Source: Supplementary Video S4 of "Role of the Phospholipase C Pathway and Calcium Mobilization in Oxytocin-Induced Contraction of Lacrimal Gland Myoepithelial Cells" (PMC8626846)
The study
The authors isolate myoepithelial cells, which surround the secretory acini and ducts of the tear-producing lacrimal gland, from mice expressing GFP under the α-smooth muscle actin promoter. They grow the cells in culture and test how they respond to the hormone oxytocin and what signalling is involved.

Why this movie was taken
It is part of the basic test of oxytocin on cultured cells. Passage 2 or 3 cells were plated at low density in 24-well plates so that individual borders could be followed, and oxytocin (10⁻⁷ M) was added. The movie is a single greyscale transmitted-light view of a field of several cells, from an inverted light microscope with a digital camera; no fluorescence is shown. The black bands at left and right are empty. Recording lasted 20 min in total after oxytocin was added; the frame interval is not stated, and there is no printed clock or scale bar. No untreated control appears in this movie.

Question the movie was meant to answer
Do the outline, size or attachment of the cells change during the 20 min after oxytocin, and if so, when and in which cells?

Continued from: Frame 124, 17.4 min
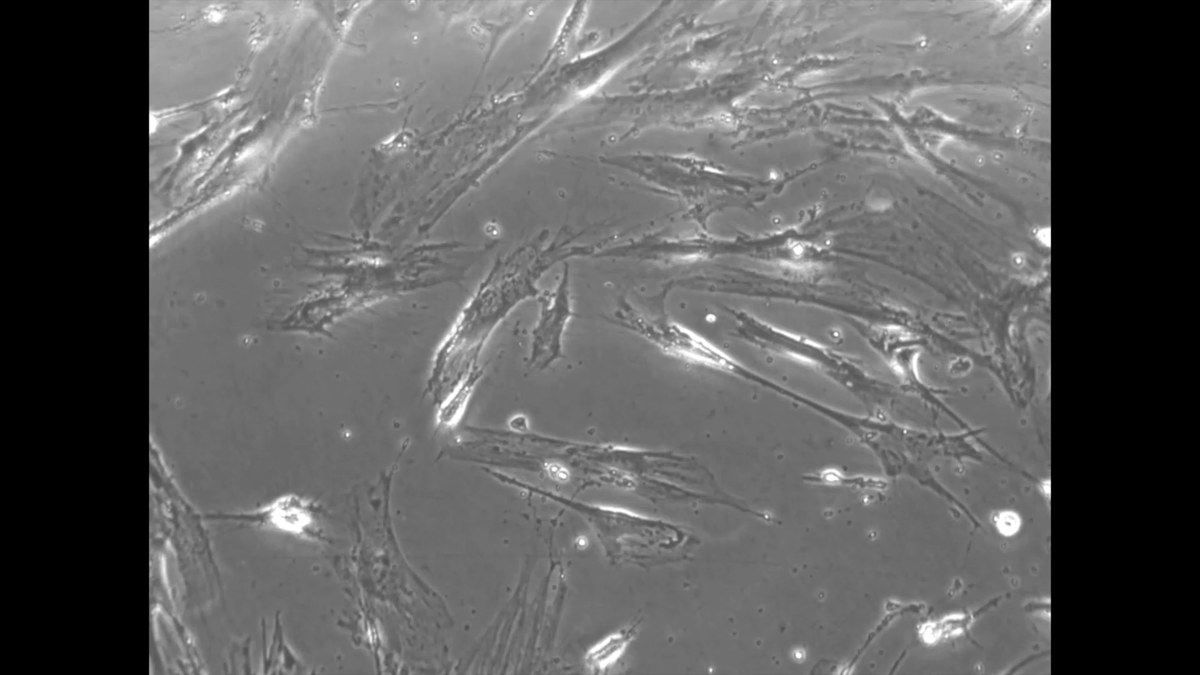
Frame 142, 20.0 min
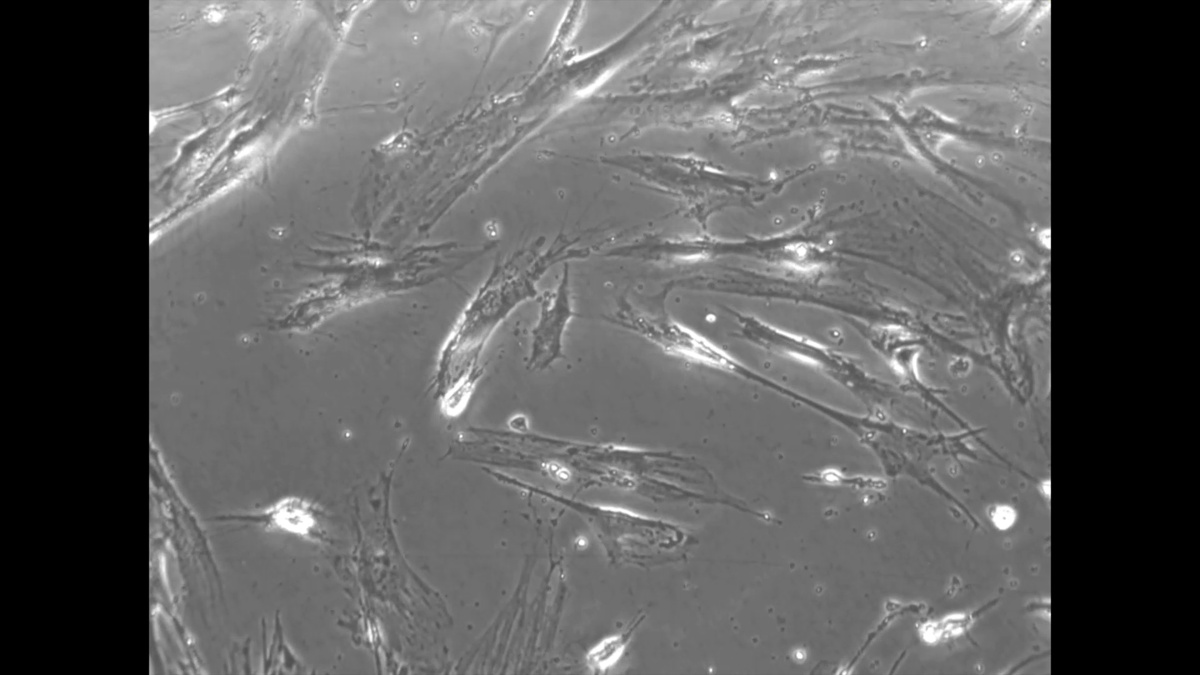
The myoepithelial cells are still releasing tension locally at 20 min, with no visible recovery. The mid-field spindle's lower end goes on withdrawing from the cell below and is now a blunt, bright, thicker tip with a wider bare gap. It moves steadily through the interval without slowing, so this is a sustained pull more than a single snap, while the upper end stays anchored. Fine hairs beside that end are probably retraction fibres. The cell below did not recoil noticeably, so little force seems to have passed between them.

The ragged cell's lower flank has drawn in further, and the large upper-left cell's margin has retreated clearly again. The gathered lower-left cell is still attached, but since about 18 min its process has thinned and drawn back at the left neighbour's border, tapering to a faint point, so that link is failing.

In the right-hand group, most tips still hold, although some spindles are narrower and brighter along their flanks than at the start, which fits contraction across the cell without loss of end anchors. Overall, a subset contracted asynchronously over many minutes, consistent with sustained actomyosin tension, but attributing it to oxytocin requires an untreated control.

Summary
Lacrimal myoepithelial cells carry smooth-muscle-type actomyosin and express the oxytocin receptor (PMC6028591). In mammary myoepithelium, oxytocin acts through Gq, calcium and myosin light chain kinase to drive shortening; this movie does not show those steps. On plastic, tension pulls against adhesions, so a cell changes outline mainly when an anchor yields.

Cells stayed spread through 1.6 min. Slow inward creep began at about 2–4 min in a lower-right cell, which separated from its neighbour, the bottom-centre cell and the broad lower-left cell. At 6.1–6.2 min the bridge between the small triangular cell and the spindle on its right parted, and both recoiled. The lower-left cell's upper margin gave way at about 5.5 min, its outer corner fastest at 7.4–8.4 min, and its upper spike after 10.8 min; it then rounded into a bright, compact body. The upper-left margin crept early and retreated faster from about 8–9 min. A second mid-field spindle, to the left of the small cell, left the ragged cell from about 10.5 min and withdrew its lower tip from about 14.5 min on. The ragged cell's lower flank collapsed mainly at 15.3–15.7 min. Many right-hand spindles kept their tips, though some narrowed, and none of the contracted cells visibly respread. Sustained tension released by local adhesion failure probably explains this.

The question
Yes, outlines and attachment changed, but unevenly. Small shifts are measurable by 4.1 min. By 10.1 min, the lower-left cell, the small triangular cell and the bottom-centre cell are clearly smaller in outline; by 20.0 min the ragged cell, the left mid-field spindle and the upper-left cell have also drawn in. The lower-left cell ends at roughly half its starting area. Attachment loss was local: tips and contacts released, but no spread cell was seen to detach fully. Projected area fell; volume was not measured.

The movie answers clearly whether, when and in which cells outlines changed, except near 0.1 min, where the image is blank, and in the blurred, overlapping upper right. It only partly tests oxytocin's effect, because it has no untreated control. Related work reports a smaller perimeter after 20 min of oxytocin in such cultured cells (PMC9491489), which fits.

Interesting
Neighbours yielded minutes apart, while many spindles kept their tips. Cells may differ in receptor level, contractility or adhesion. The asynchrony is clear; its cause is uncertain. Calcium imaging with traction-force microscopy, then staining the same cells for oxytocin receptor, α-smooth muscle actin and vinculin, could separate these.

Shape changed by continuous slow creep punctuated by quick releases, often leaving hair-like strands. Intervals that look still at a glance often contain measurable inward movement. Adhesion rupture may time the quick steps, hiding an earlier rise in tension. I am fairly confident of the pattern, less of the mechanism. Faster imaging of paxillin and traction on soft gels, with blebbistatin as a test of myosin, would show whether force precedes release.

The lower-left cell became lumpy and nearly round, without visible recovery by 20 min. This could be sustained contraction, possibly through Rho-kinase, or injury. I cannot distinguish them. Viability dyes, hormone washout, a receptor antagonist, a Rho-kinase inhibitor and vehicle-treated cells would help.

